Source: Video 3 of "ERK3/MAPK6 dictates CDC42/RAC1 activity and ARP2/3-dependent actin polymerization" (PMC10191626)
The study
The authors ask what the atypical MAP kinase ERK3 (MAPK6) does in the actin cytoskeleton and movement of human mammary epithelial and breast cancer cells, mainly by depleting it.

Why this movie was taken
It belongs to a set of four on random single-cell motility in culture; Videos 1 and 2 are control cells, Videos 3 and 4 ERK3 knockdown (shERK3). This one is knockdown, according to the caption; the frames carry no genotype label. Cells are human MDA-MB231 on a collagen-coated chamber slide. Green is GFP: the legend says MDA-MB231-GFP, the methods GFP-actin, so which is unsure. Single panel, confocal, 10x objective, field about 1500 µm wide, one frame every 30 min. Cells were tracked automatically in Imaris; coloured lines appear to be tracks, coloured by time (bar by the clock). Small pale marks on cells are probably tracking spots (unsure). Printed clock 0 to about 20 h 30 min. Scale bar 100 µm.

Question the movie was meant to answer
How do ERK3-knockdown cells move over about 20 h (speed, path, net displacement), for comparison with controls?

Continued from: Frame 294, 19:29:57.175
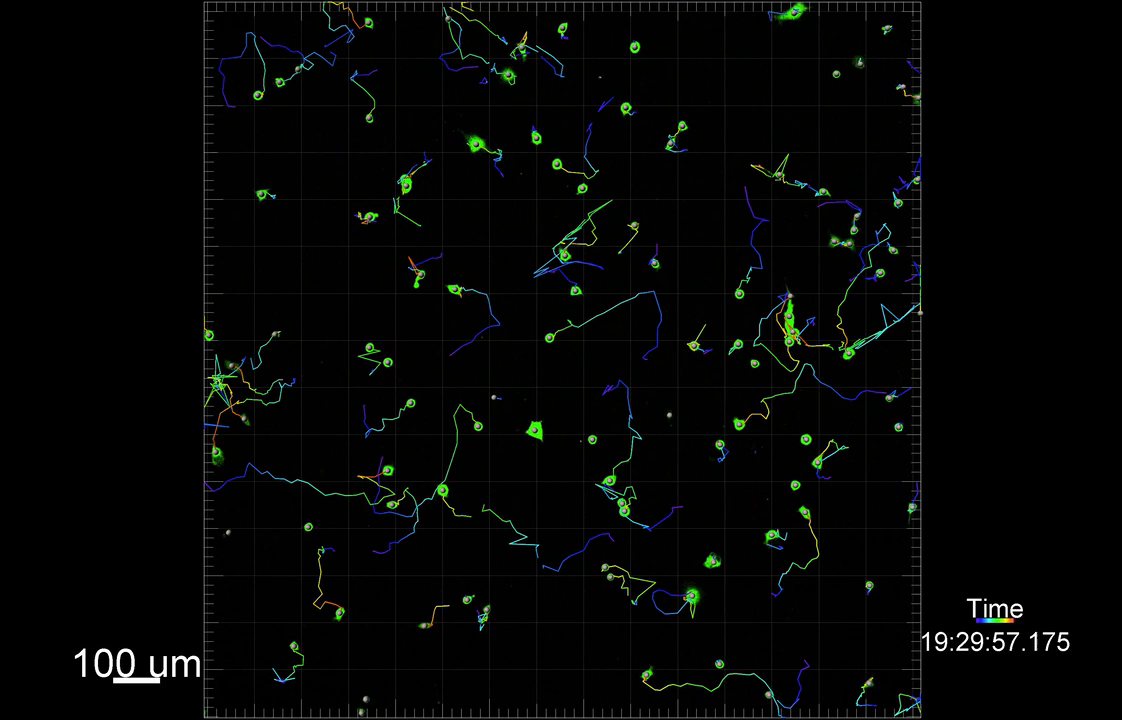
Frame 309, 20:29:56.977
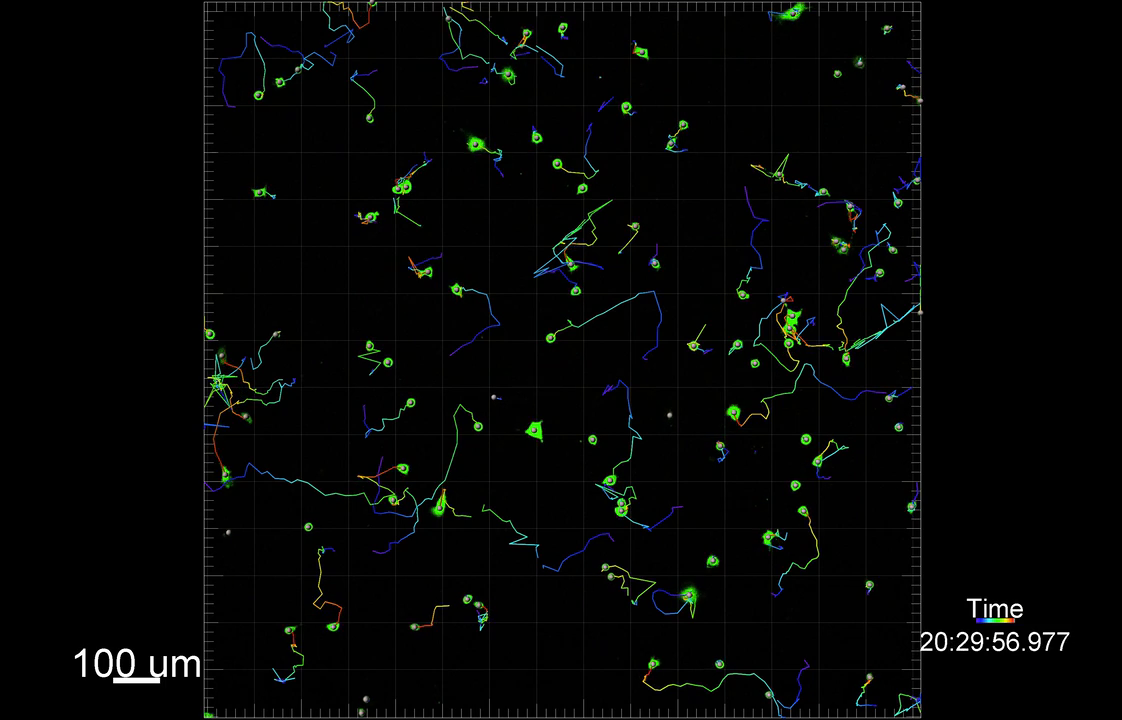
Crawling restarts again in several paused ERK3-depleted cells, so individual stalls remain reversible at 20 h. Left of centre, a compact cell pushes out downward by 20:00 and by 20:30 has a broad front and narrow tail, its body about 35 µm further on. Probably branched actin widened the front while myosin II drew in the rear. The bottom wedge, still at 20:00, turns and advances about 25 µm. Near the top, a round cell that had left almost no track spreads and shifts roughly 15-20 µm, so even 20 h of inactivity need not mean lost motility.

These restarts do not restore the early pace. Well-separated cells average about 11 µm/h in this last hour against about 17 µm/h at the start, and only about a quarter of half-hour steps exceed 10 µm/h, compared with half then; fewer cells are moving, for reasons the GFP cannot show. The cell leaving the left-edge group is an exception, covering about 50 µm in the hour. The long cell at right shortens and broadens on its new axis, as if its rear had caught up with its front, though neighbours still touch it. The triangular cell remains anchored throughout.

Depletion therefore leaves protrusion, retraction and sustained crawling possible; whether it changes their speed or frequency needs the controls.

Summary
MDA-MB231 cells move singly by extending a front, gripping collagen and retracting the rear. In other cells, this cycle combines branched actin, integrins and myosin II. This movie shows its shape changes and displacements, not the molecules.

At 0 h the ERK3-depleted population mixes round cells with wedges and spindles. By 2.5 h the fastest have covered about 100 µm in differing directions, while many round cells stay put. From 4.5 to 6.5 h, cells turn, reverse, loop or round up. Rounding proves reversible in several by 9 h, and fast crawling recurs: one cell covers about 130 µm between 9 and 11 h. Near 12:30 one cell reverses on approaching a neighbour, while other pairs stay joined. At least six round cells divide between 2:30 and 18:30. A very long cell crawls in from the right and turns past a neighbour by 19:30. Crawling restarts in some cells up to 20:30, but the mean speed of well-separated cells falls from about 17 to 9-11 µm/h. A spread triangular cell remains anchored throughout.

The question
The movie answers largely, with Videos 1, 2 and 4 for comparison. ERK3-knockdown cells move very unequally. Of 27 cells followed for most of the run, 16 end within 30 µm of their start. Movers crawl in bouts, up to about 40-65 µm/h, separated by pauses. Paths range from nearly straight to looped. The longest net journeys end about 320 and 415 µm from their origin, only 16-20 µm/h.

Measured identically, well-separated cells average about 13 and 14 µm/h in the two knockdown movies and 19 in both controls; 36-45% against about 50% of half-hour steps exceed 10 µm/h. Net displacement of moving cells over 4 h and path straightness were not lower in knockdown. This suggests fewer or slower moves rather than lost direction. The support is modest: there are two fields per genotype, speeds vary within fields, and controls are denser. An earlier study of this line on collagen found no significant change in mean speed after ERK3 depletion, but greater spreading and elongation (PMC4955959). Knockdown is unverified per cell, and broken or misjoined tracks make the overlaid paths unreliable in crowded groups.

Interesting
1. Motility switches on and off, and is increasingly off. Former movers round up and crawl again by 9 h, and a round cell near the top spreads only at 20:30; yet steps above 10 µm/h fall from about half to a quarter. Controls and Video 4 also slow, but less. Medium, light or fading adhesion could contribute. Imaging paxillin with a per-cell ERK3 readout could separate these.

2. Spreading does not ensure movement. The triangular cell changes corners for 20 h without moving its body. Balanced protrusions or excessive adhesion could explain it; I am confident of the behaviour, not the cause. Traction microscopy and mild myosin II inhibition would test this.

3. Many still, round cells are alive and cycling. Several divide after hours without moving, and some daughters spread and crawl at once, so division can restart movement. Two others become two-lobed near 13:30 and are single again later, perhaps failed divisions or blebbing. Detected cells rise little (68 to 71; 55 to 64 in Video 4) compared with controls (68 to 87 and 73 to 100), which could mean slower proliferation, but cells also enter and leave. A nuclear marker, EdU and a viability dye in both genotypes would help.

